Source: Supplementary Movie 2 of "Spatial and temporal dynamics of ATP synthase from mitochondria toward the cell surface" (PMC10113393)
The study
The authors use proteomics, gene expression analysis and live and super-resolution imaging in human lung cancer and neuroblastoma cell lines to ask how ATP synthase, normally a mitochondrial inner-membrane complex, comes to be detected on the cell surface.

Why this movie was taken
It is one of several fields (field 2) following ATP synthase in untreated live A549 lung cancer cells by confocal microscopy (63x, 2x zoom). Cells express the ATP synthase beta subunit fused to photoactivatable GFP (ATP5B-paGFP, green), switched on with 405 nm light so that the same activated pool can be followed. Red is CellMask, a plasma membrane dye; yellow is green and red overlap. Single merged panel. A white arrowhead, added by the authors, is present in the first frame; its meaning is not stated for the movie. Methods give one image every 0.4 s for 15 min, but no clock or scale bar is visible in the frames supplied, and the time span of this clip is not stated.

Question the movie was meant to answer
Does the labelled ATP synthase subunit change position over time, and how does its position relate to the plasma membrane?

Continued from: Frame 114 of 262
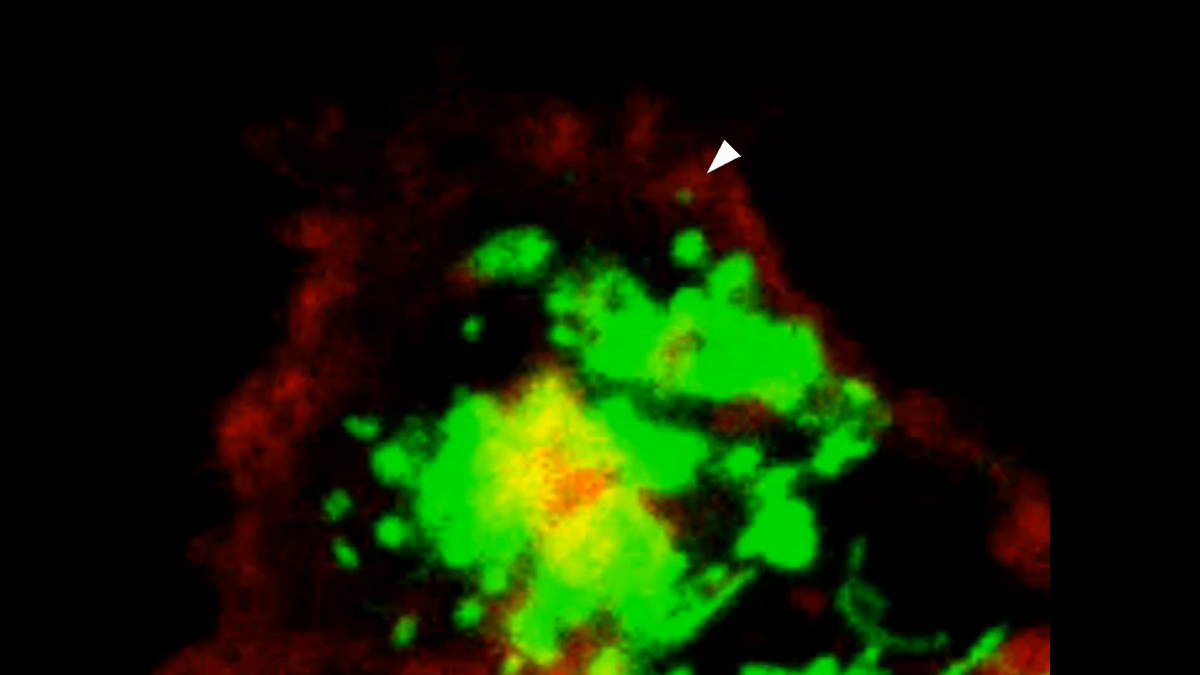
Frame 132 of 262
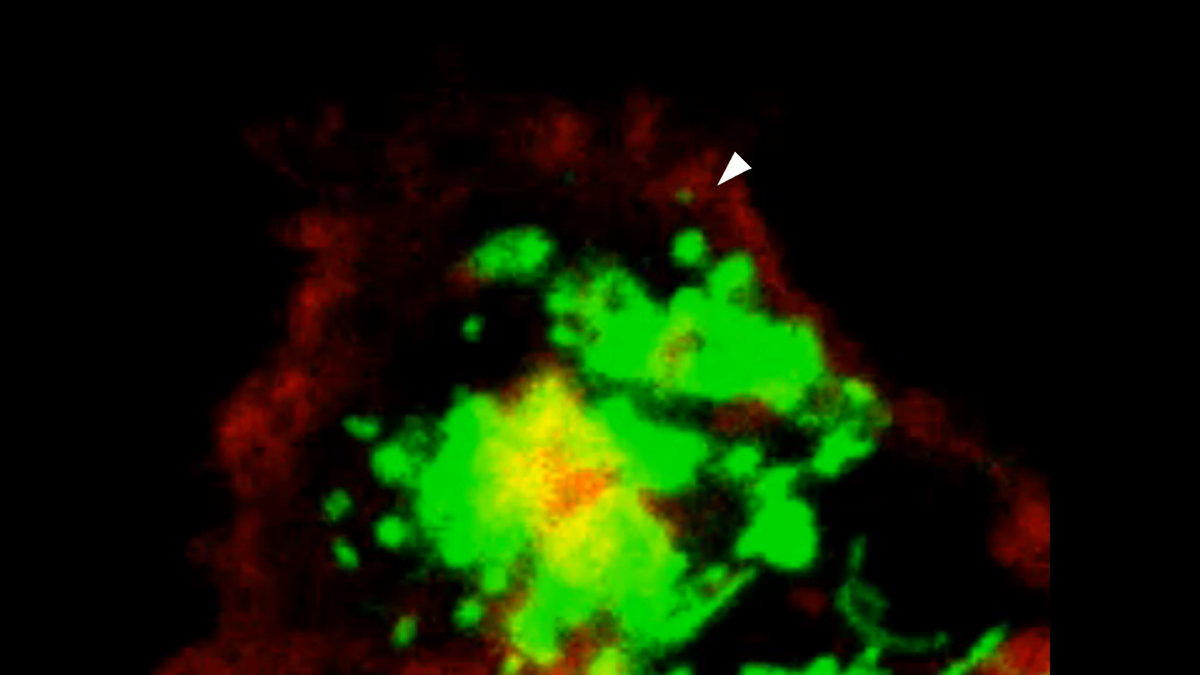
The labelled ATP synthase pool shows no change in this interval. The faint ATP5B-positive dot keeps its place and its slight mixed signal in the CellMask-stained peripheral zone, the gap to its rounded neighbour stays open, and the central mass and upper cluster remain apart. Only the authors' arrowhead moves, ending nearer the cell edge.

Because the fine grain of both signals is preserved, this is probably another held time point, so the dot's stillness is not evidence of docking, and its repeated overlap with CellMask is the same observation rather than a second one. The case for an outward-moving fragment therefore still rests on a single step, and my last note leaned on it too firmly: the dot's earlier approaches were followed by returns, and a different small body entering focus could also look like an advance. A further outward step, with the dot keeping its identity, would be stronger evidence for transport toward the plasma membrane.

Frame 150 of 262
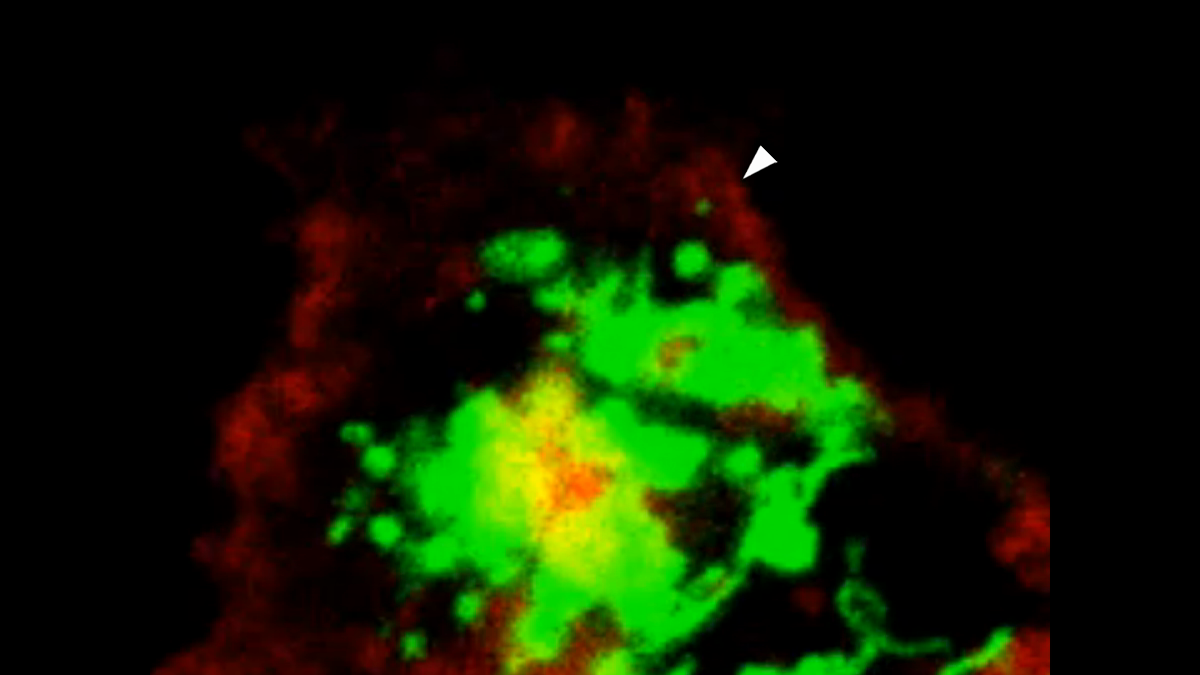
The labelled ATP synthase pool takes another single step, and the faint ATP5B-positive dot shifts sideways toward the CellMask-rich flank but also slightly deeper into the cell. The deeper part is shared: its rounded neighbour and the fainter second dot move inward by similar amounts, while the outer edge hardly moves, so the local cytoplasm was probably displaced as a whole. The sideways part belongs to the dot, since the other two barely shift that way. The dot therefore probably has movement of its own, which makes a tether less likely, but this is wandering beneath the membrane more than the direct outward run that would have strengthened the transport case. It still overlaps CellMask inside the outer edge, without visible spreading or merging; the arrowhead, not the dot, then drifts outward.

The mitochondria reorganise more strongly on the peripheral side, where a previously separate body now forms a strand joining the upper cluster to the large rounded body below. This could be fusion, though the earlier contact there reopened, so overlap in depth remains possible. Nearby, the upper cluster puts out short projections and a small body separates from its margin.

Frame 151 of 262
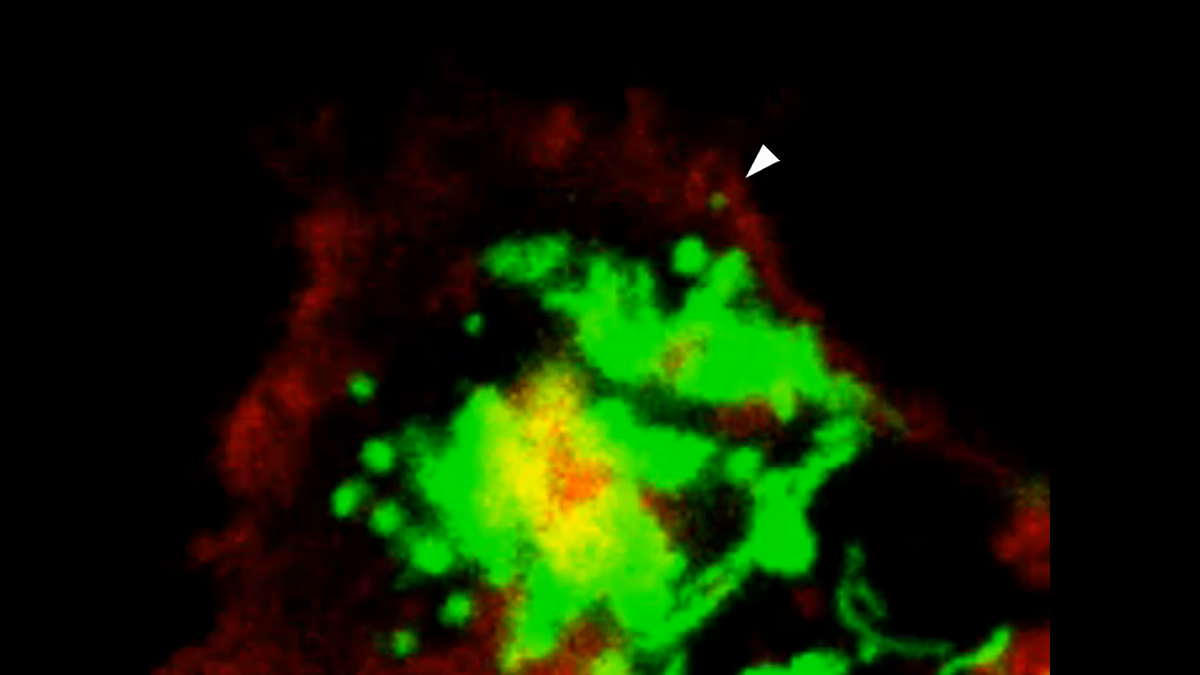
The small ATP5B-positive dot advances again toward the CellMask-rich flank and now shows a stronger mixed signal, while its rounded neighbour hardly moves. The widening gap argues further against a tether or drift. With the two preceding steps, this makes net travel of a mitochondria-derived fragment to the cell margin more likely, and "wandering" in my last note now looks too cautious. The dot remains compact, so it could lie just beneath the membrane or overlap membrane above or below it. Docking and insertion remain unproven, and microtubule transport is only a guess.

The strand on the peripheral side stays joined to the large rounded body, but a dim gap now separates it from the upper cluster. This favours transient contact over lasting fusion at that end. A faint tapering extension of the cluster overlaps CellMask along the flank. On the opposite side, small bodies take up different positions, and a looped tubule opens into a narrower shape, consistent with independent mitochondrial movement and remodelling.

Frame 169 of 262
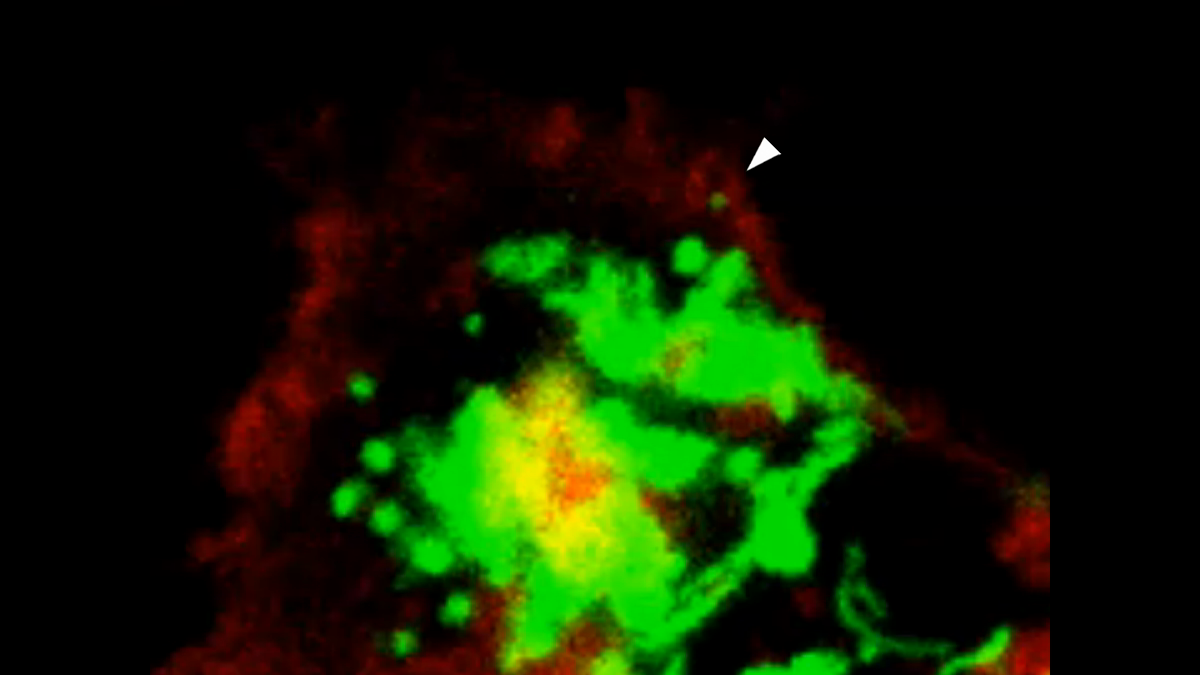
The labelled ATP synthase pool does not visibly change in this interval. The compact ATP5B-positive dot keeps its position and mixed signal beside the CellMask-rich flank, the gap to its rounded neighbour stays open, and the upper cluster, strand and looped tubule keep their shapes. Only the authors' arrowhead moves, drifting slightly away from the dot toward the outside of the cell.

The preserved fine grain of both signals again suggests a held time point, so the dot's persistence at the margin is not evidence of docking. The case for net outward travel stays where the last step left it: more likely than a tethered tip, but dependent on the same dot having been followed across skipped time. A confocal section also cannot separate a fragment just beneath the membrane from subunit within it. Lasting overlap at later time points, or spreading of ATP5B along the CellMask edge, would be more telling.

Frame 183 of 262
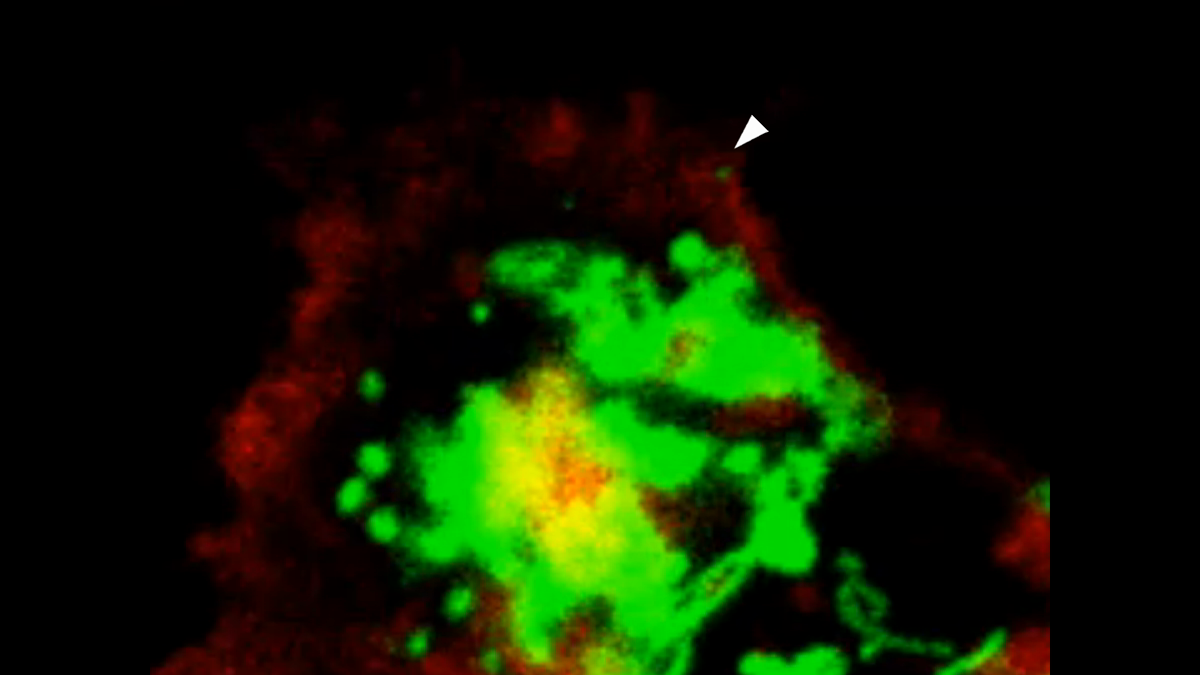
The ATP5B-positive dot takes another single step outward and now lies in the CellMask-stained margin near the cell's outer corner. Its rounded neighbour barely moves, so the gap widens again, and drift or a tether explains this poorly. This is the further advance I had asked for, and it strengthens the case for net travel of a mitochondria-derived fragment to the cell edge. The dot is also smaller and dimmer, however, probably from partial loss of focus or loss of labelled subunit. ATP5B does not visibly spread along the edge, so dispersal into the membrane is not shown. The position then holds, probably because the image is held.

The very faint second dot, which I had dismissed, is now clearer but slightly deeper in the cell, so not every small body moves outward. The peripheral strand has shortened, and the cluster's tapering extension has become a broader patch overlapping CellMask. On the opposite flank, one small body no longer stands apart from the main mass, through contact, fusion or overlap in depth.

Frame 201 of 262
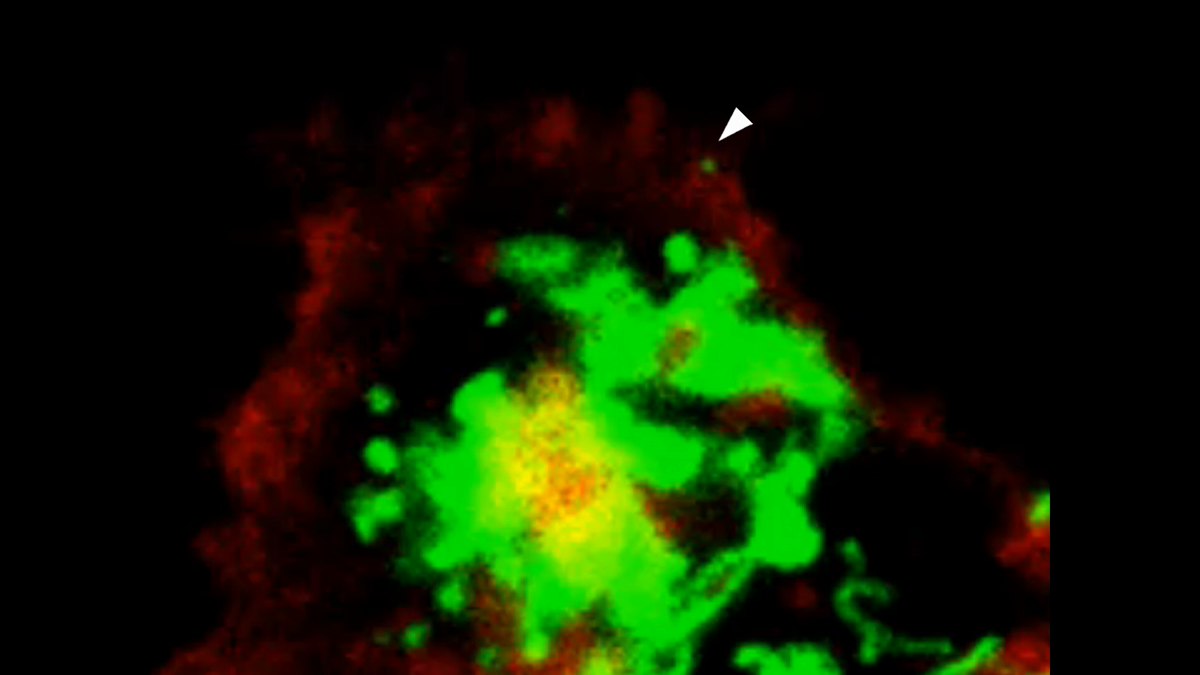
The ATP5B-positive dot stays in the CellMask-stained margin but slips along it, away from the flank edge and slightly toward the leading edge, regaining some brightness. Its rounded neighbour shifts the same way by a smaller amount, so local movement of this part of the cell may explain some of the shift. A dot fixed at the flank membrane would not be expected to leave that edge unless the membrane moved too; it more likely remains a compact fragment beneath or near the membrane. The recovery favours focus over loss of subunit as the cause of its earlier dimming. Insertion is still not shown.

The cluster's broad patch overlapping CellMask has shrunk back, so that contact was not lasting delivery. On the central mass, a smooth rounded lobe now stands out on the shoulder away from the arrowed flank. Two small bodies farther along that side form one irregular body, through fusion or close contact, while the looped tubule opens into a hook. At the far end of the CellMask-rich flank, ATP5B-positive material that had just begun to show becomes bright. A wider view of the same cell (Supplementary Movie 1) shows a large labelled cluster just outside this field at earlier times, so this is probably that cluster's edge, not delivery from the arrowed region. All this came in one step, then held, so the dot's later stillness is not docking.

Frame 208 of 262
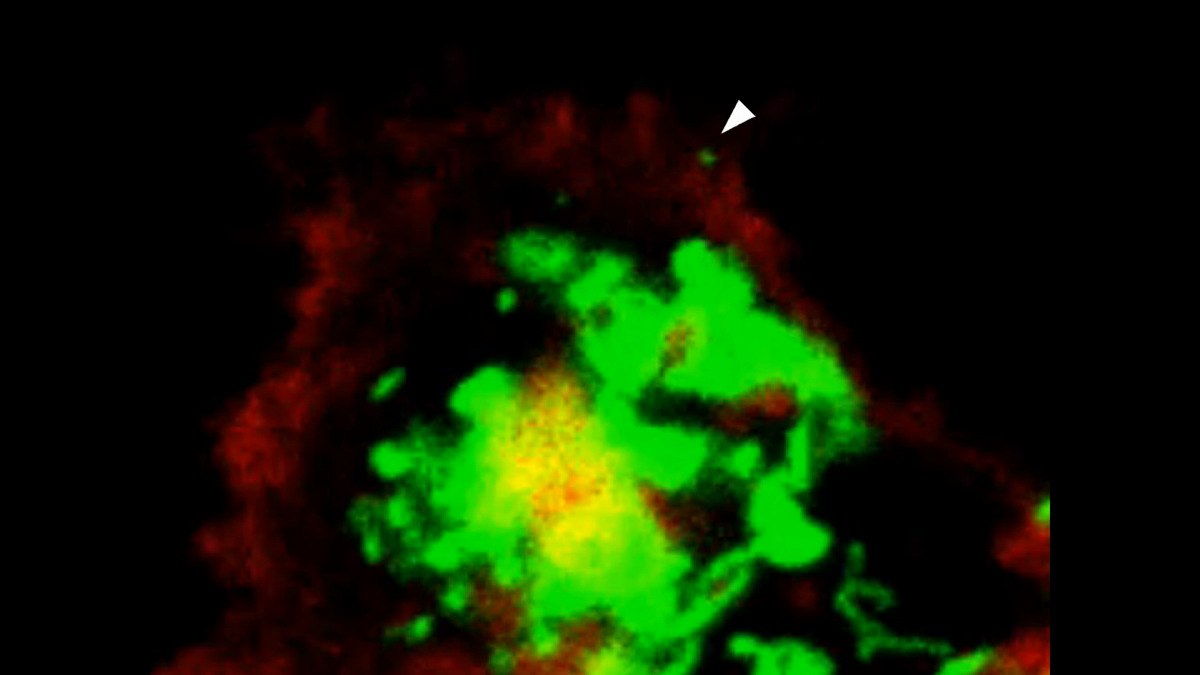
The small ATP5B-positive dot moves a little further toward the leading edge, staying compact within the faint CellMask-stained margin. The fainter second dot and an outlying mitochondria-like body deeper in the cell also move that way, while the tubules on the opposite side and the outer edge barely shift. Local cytoplasmic movement, or shared microtubule tracks, could therefore carry several bodies together. This step adds to the dot's outward displacement, but is weak evidence for transport specific to that fragment, and insertion remains unshown.

The dot's rounded neighbour has meanwhile merged in outline with the main mass, as the dimmer bridge that had linked them fills in with bright signal. Its separation was probably never complete, and the filling could be fusion, a thickening link or overlap in depth. Elsewhere, one small body elongates, the recently joined irregular body breaks into dim patches, probably through remodelling or loss of focus, and the body above the large rounded one thins into a rod. These changes arrive in one step, so rates remain unknown.

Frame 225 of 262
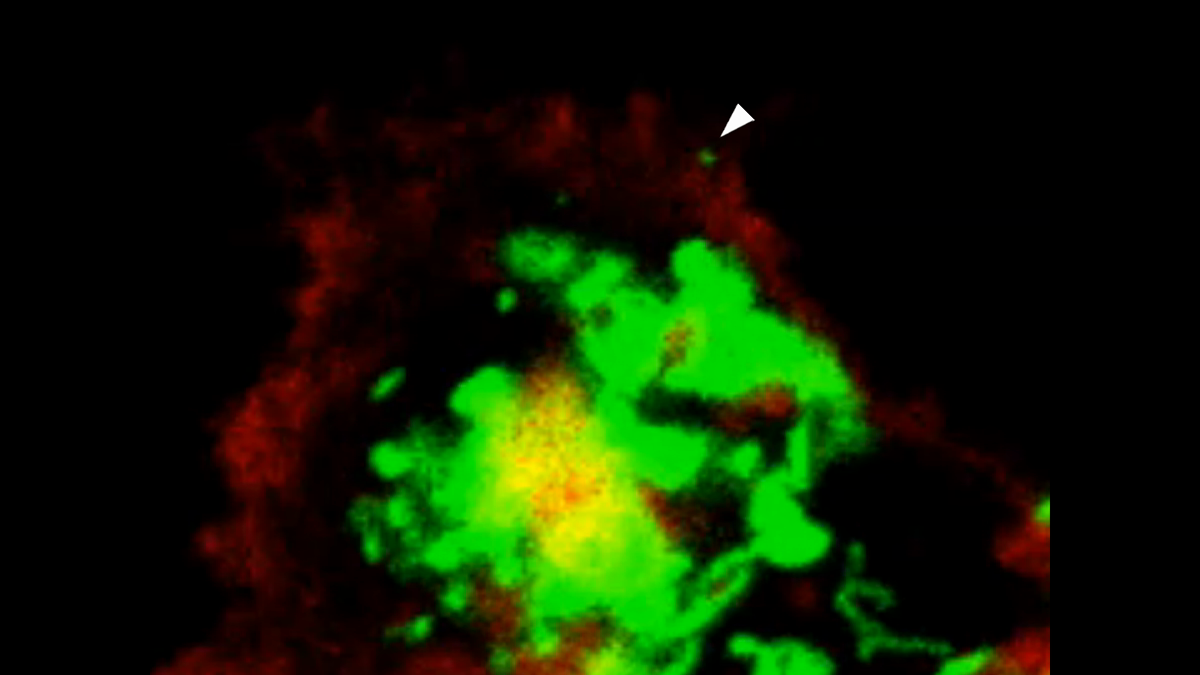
The labelled ATP synthase pool does not visibly change in this interval. The compact ATP5B-positive dot keeps its place in the faint CellMask-stained margin near the leading edge, the fainter second dot stays deeper in the cell, and the dot's former neighbour remains joined in outline to the main mass. Only the authors' arrowhead moves, settling slightly closer to the dot.

The unchanged fine grain of both signals again suggests a held time point, so the dot's stillness is not evidence of docking, and the joined outline is not further support for mitochondrial fusion. Net outward displacement of a small, probably mitochondria-derived body remains the best reading, provided the same dot has been followed throughout. Whether a motor carried it or local cytoplasmic movement did, and whether any subunit has entered the plasma membrane, stays open.

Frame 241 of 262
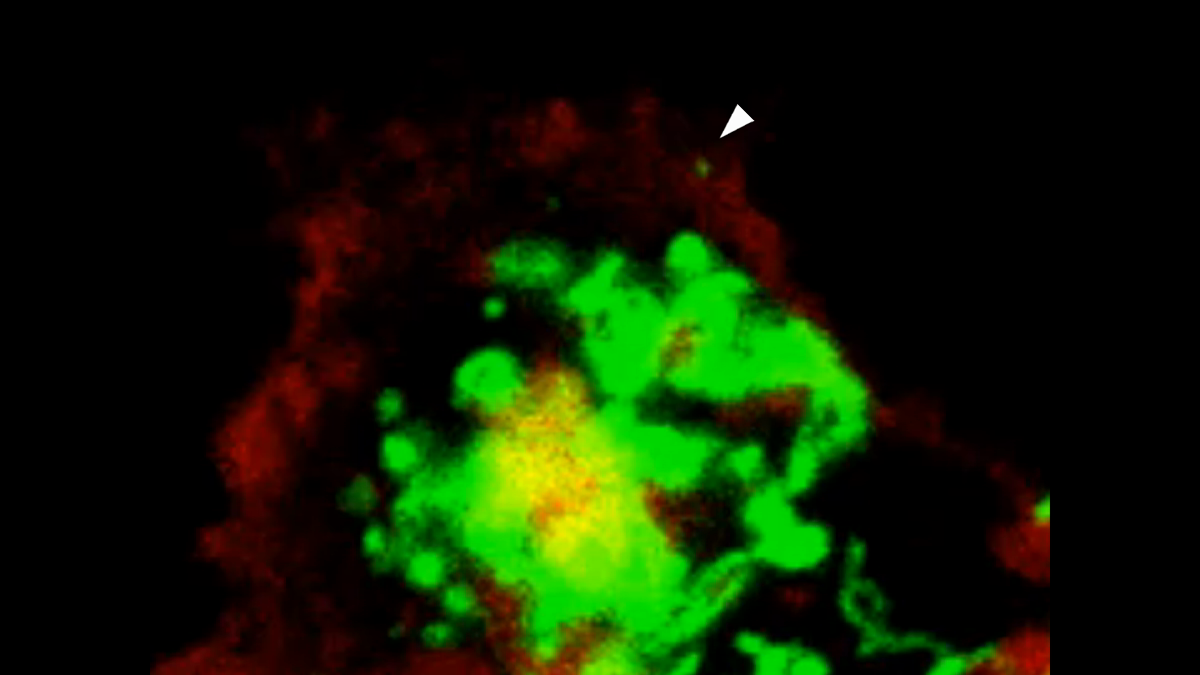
The ATP5B-positive dot slips back slightly, deeper into the CellMask-stained margin, and dims a little. The fainter second dot, the upper cluster and a small body beside it also shift away from the leading edge or the arrowed flank, while the outer edge and distant tubules barely move. Shared local cytoplasmic flow or tracks therefore explain this step better than dot-specific transport. The reversal is small compared with the distance the dot has already gained from its rounded neighbour, so net outward travel still stands, but the dot is neither advancing steadily nor held at the margin. Its mixed signal may reflect overlap with membrane dye around it rather than insertion.

The rounded lobe on the shoulder of the central mass has swollen into a nearly separate globe with a slightly dimmer centre, as a swollen or curling mitochondrion might look. Along that same side, the dim patches and a rod-shaped body give way to more discrete, rounded bodies, fitting mitochondrial fragmentation or rounding, perhaps under light stress, although tubules seen end-on could look similar. Meanwhile a peripheral rod joins the main mass as a curved strand, and the hooked tubule closes into a loop. Remodelling thus runs both ways. It arrives in one step and then holds, so rates remain unknown.

